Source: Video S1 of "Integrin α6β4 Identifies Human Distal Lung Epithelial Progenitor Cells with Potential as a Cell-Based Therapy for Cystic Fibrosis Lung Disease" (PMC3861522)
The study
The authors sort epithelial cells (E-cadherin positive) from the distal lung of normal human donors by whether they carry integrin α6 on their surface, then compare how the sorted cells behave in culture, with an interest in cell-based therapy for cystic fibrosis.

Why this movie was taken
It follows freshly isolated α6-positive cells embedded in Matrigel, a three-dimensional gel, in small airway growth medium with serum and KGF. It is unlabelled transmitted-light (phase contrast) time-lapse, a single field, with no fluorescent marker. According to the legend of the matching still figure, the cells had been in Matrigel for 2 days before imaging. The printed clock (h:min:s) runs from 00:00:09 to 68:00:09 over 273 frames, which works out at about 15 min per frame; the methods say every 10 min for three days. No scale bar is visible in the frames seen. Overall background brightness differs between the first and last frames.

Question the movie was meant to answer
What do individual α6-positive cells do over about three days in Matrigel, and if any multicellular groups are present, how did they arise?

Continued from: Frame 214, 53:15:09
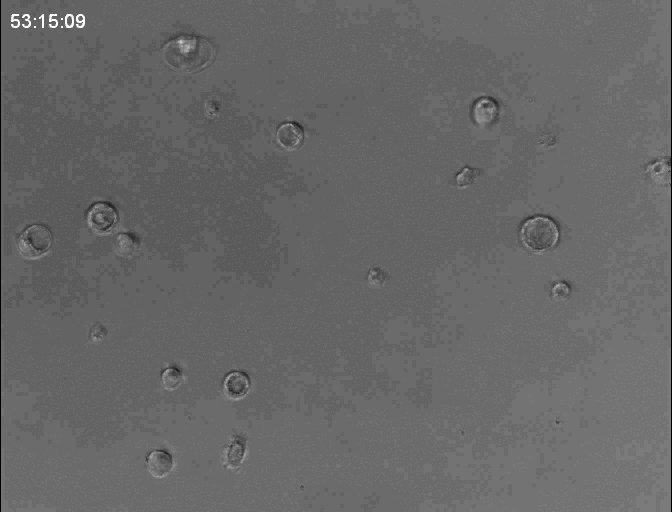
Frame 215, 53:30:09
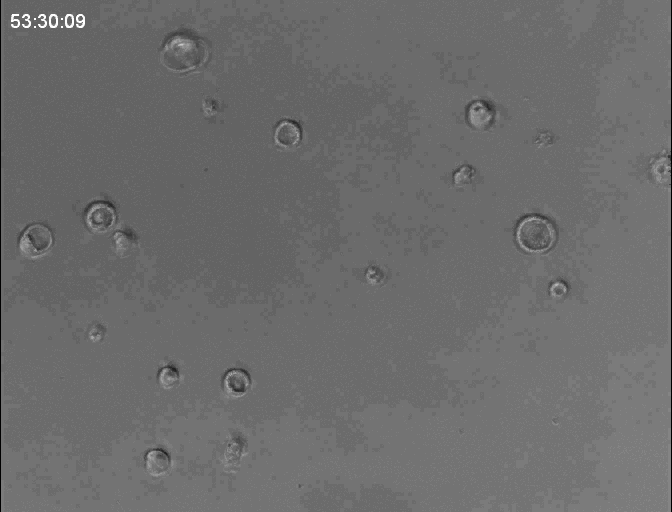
The cells are still single objects, with no separation or lasting contact in these 15 minutes. The top body keeps its wide, thin-walled oval outline, only slightly rounder than before, while the bright cytoplasm gathered along its upper side spreads out within it. The clear compartments are therefore holding their volume while the cell material beside them rearranges, and a small change in depth could add to the effect. Nothing in so short a step argues against the enlargement built up over the preceding hours.

The far-left cell keeps its clear compartment beside granular cytoplasm, and the boundary is now straighter. The outer edge stays round and uninterrupted, as it would around a vacuole or a closed lumen. The small granular cell below the upper-right cell loses its pointed extensions and becomes lobed, consistent with retraction and blebbing. The upper-right cell shifts slightly away from the top. The bottom cell turns paler and more ragged again, and the close pair stays close without a demonstrable junction.

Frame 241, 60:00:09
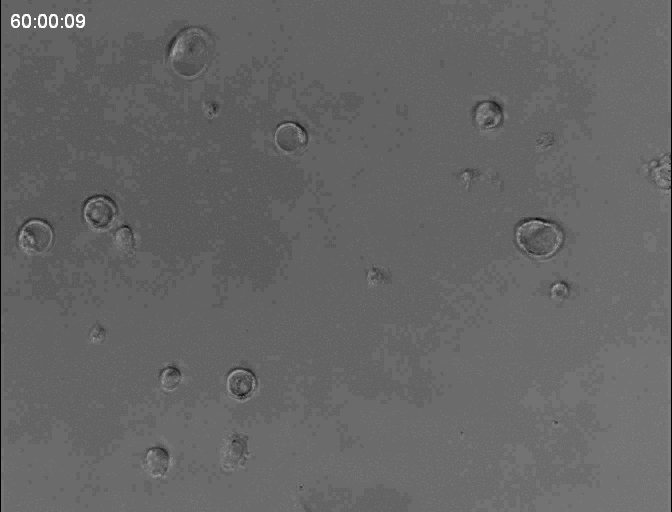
The first convincing death occurs here. The small lobed granular cell below the upper-right cell pushes out a round bleb nearly its own size at 54:00 and is a row of fragments by 54:15. Two pieces remain through 56:45, but they shrink and fade to a faint scrap, so this is disintegration, probably apoptosis, and not division into daughters. The blebbing I noted at 53:30 was most likely its prelude.

Other bodies keep enlarging. The upper-central one broadens by about a seventh, and the clear space that has been growing in it since about 40 hours now fills nearly all of it, with the remaining cytoplasm in a thin rim and a small cap. The far-left one has the same layout. That shared pattern fits fluid accumulating in vacuoles or lumens, though one focal plane cannot separate them. The top body becomes a larger, smooth, upright oval, and the large right-hand one, round until 59:00, turns wide and uneven-edged by 60:00. No separate daughters emerge from any of them.

The smaller cell of the close pair extends a thin process away from its partner at about 54:30, rounds up, then becomes oval again. It comes very near without a demonstrable junction, so nothing has formed by aggregation.

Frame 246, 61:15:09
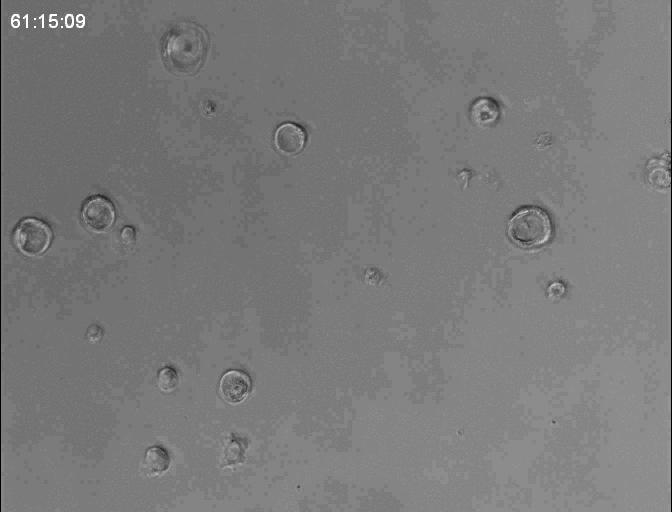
The smaller cell of the close pair is losing its body and is probably starting to die. Oval at 60:00, it contracts by 60:15, then draws into a small, dense remnant about half its former length by 61:00, leaving a pale, granular patch on the side away from its partner. Its earlier shape changes reversed, but this loss is steady and the patch looks like shed blebs or cytoplasm, consistent with apoptosis. A thinly spread lamella is the main alternative, and re-expansion would rule out death. Its partner stays round and the gap widens slightly, so E-cadherin has not joined them. The cell at the bottom left, smooth and round until about 59:00, also frays along its lower edge, with a granular patch beginning to spread from it.

The large right-hand body turns upright by 60:15, is nearly round at 60:45 and ends slightly angular, having shifted by about a fifth of its diameter. Its wide shape was therefore transient, probably cortical remodelling. The far-left and upper-central bodies keep their clear compartments and crescents, supporting persistent vacuoles or lumens. The top body keeps changing inside. No separate daughters appear and no neighbours merge.

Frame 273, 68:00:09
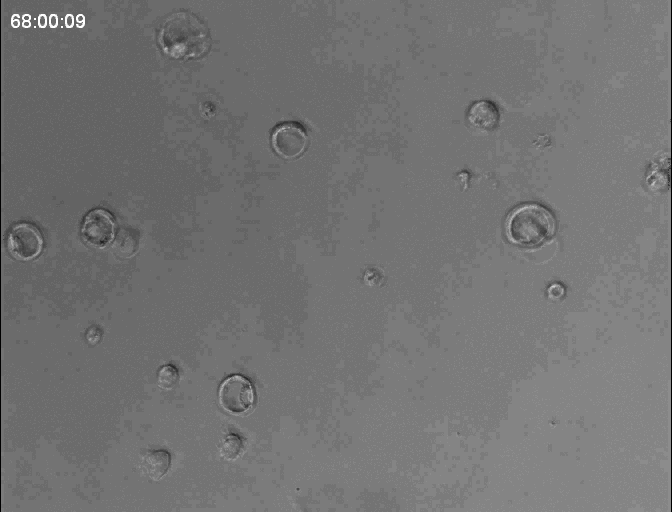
The enlarged bodies end as thin-walled, largely hollow spheres. The far-left and upper-central ones still hold clear compartments, seen for some 17 and more than 20 hours, so these are vacuoles or lumens and not blebs. The cell above the bottom one widens by about a fifth. A granular band crosses it at 62:00–63:45, a boundary separates two domains at 66:15–67:45, and by 68:00 a large clear space lies beside a lens-shaped cap. That could be two cells flanking a lumen, or one cell displaced by a vacuole. The large right-hand body forms thin-walled bulges at different places on its rim, changing every 15–30 minutes, best explained by membrane detaching from the actin cortex as blebs.

Other cells fail or drift. The smaller cell of the close pair broadens into a pale, granular patch by 64:30, then ends pale and rounded, touching or overlapping its partner; re-expansion weakens my apoptosis reading, although a leaky, dying cell could swell too. The bottom-left cell loses its outline on one side to a spreading granular patch, either dying or flattening. The bottom cell rounds up again, supporting viability.

After 68 hours the enlarged bodies each derive from one isolated starting object, with no aggregation. How many cells each contains cannot be counted.

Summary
Integrin α6 probably lets isolated lung epithelial cells grip Matrigel's laminin, while E-cadherin could hold cells together if they met or divided. About seventeen mostly solitary round cells were present at 00:00. The elongated far-left cell rounded up by 02:45 while shifting about half a diameter. The upper-central cell migrated farthest, about two diameters by 39:00. The bottom cell alternated between ragged and rounded forms (ragged at 13:30, round at 19:30, ragged at 22:00 and 47:00, round at 68:00), so raggedness was not death. The smaller cell of the close pair became a spindle by 26:00 and rounded by 29:00, repeating this at 37:00–38:15. A subset began to enlarge at roughly 20–30 hours, and by 68:00 six bodies were about 1.6–2 times their early diameter, most with clear compartments, while several neighbours kept their size. One granular cell fragmented from 54:15, probably by apoptosis, and the bottom-left cell frayed after 60:00. The enlarged bodies may be single vacuolated cells or small clonal cysts with unresolved internal boundaries. Neither α6 engagement nor a response to KGF was tested here.

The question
The movie answers this partly. Individual cells remodel, move locally and, in a subset, enlarge in place into thin-walled, cyst-like bodies; others stay small, and a few fail. Each of the six enlarged bodies can be followed back to one isolated starting object, and no neighbours merge to make one. This differs from human alveolar type II cells in Matrigel, reported to build cysts only by migration and aggregation, without proliferation [PMC2653231]. If any body here is multicellular, origin from one cell is therefore favoured. No daughters come apart, but daughters held together would not need to. The far-left cell was two-lobed at 29:00–36:00 before becoming round. Internal walls crossed the top body (41:45, 42:30, 53:00) and the one above the bottom cell (66:15–67:45). These hint at division without proving it, since phase contrast in one plane cannot count cells. Contact in the close pair at 68:00 is too late to establish adhesion. Clonal colony formation is favoured over aggregation, but not demonstrated.

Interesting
1. Six bodies enlarge while similar neighbours do not. This may reflect different growth capacity among α6-positive cells, or swelling. I am confident of the enlargement but not its cause. Nuclear and membrane reporters, EdU and confocal stacks would separate division from hypertrophy.

2. Clear compartments account for much of the added volume. They expand in the right-hand body from about 29:00, in the upper-central one from about 40:00 and in the far-left one from 49:45, and they persist, unlike the blebs, which change within 15–30 minutes. They could be lumens or vacuoles. In human nasal organoids, lumen size tracks CFTR activity [PMC7349680], so staining for ZO-1, podocalyxin and LAMP1, plus forskolin with and without a CFTR inhibitor, would test polarity and CFTR-dependent fluid secretion, relevant to cystic fibrosis.

3. The bottom cell and the smaller cell of the close pair repeatedly change shape with little net travel. Protrusion followed by contraction is moderately likely, though depth changes may contribute. LifeAct imaging with gel-embedded beads would show traction; blocking α6 or ROCK would test whether adhesion and contractility drive the cycles.

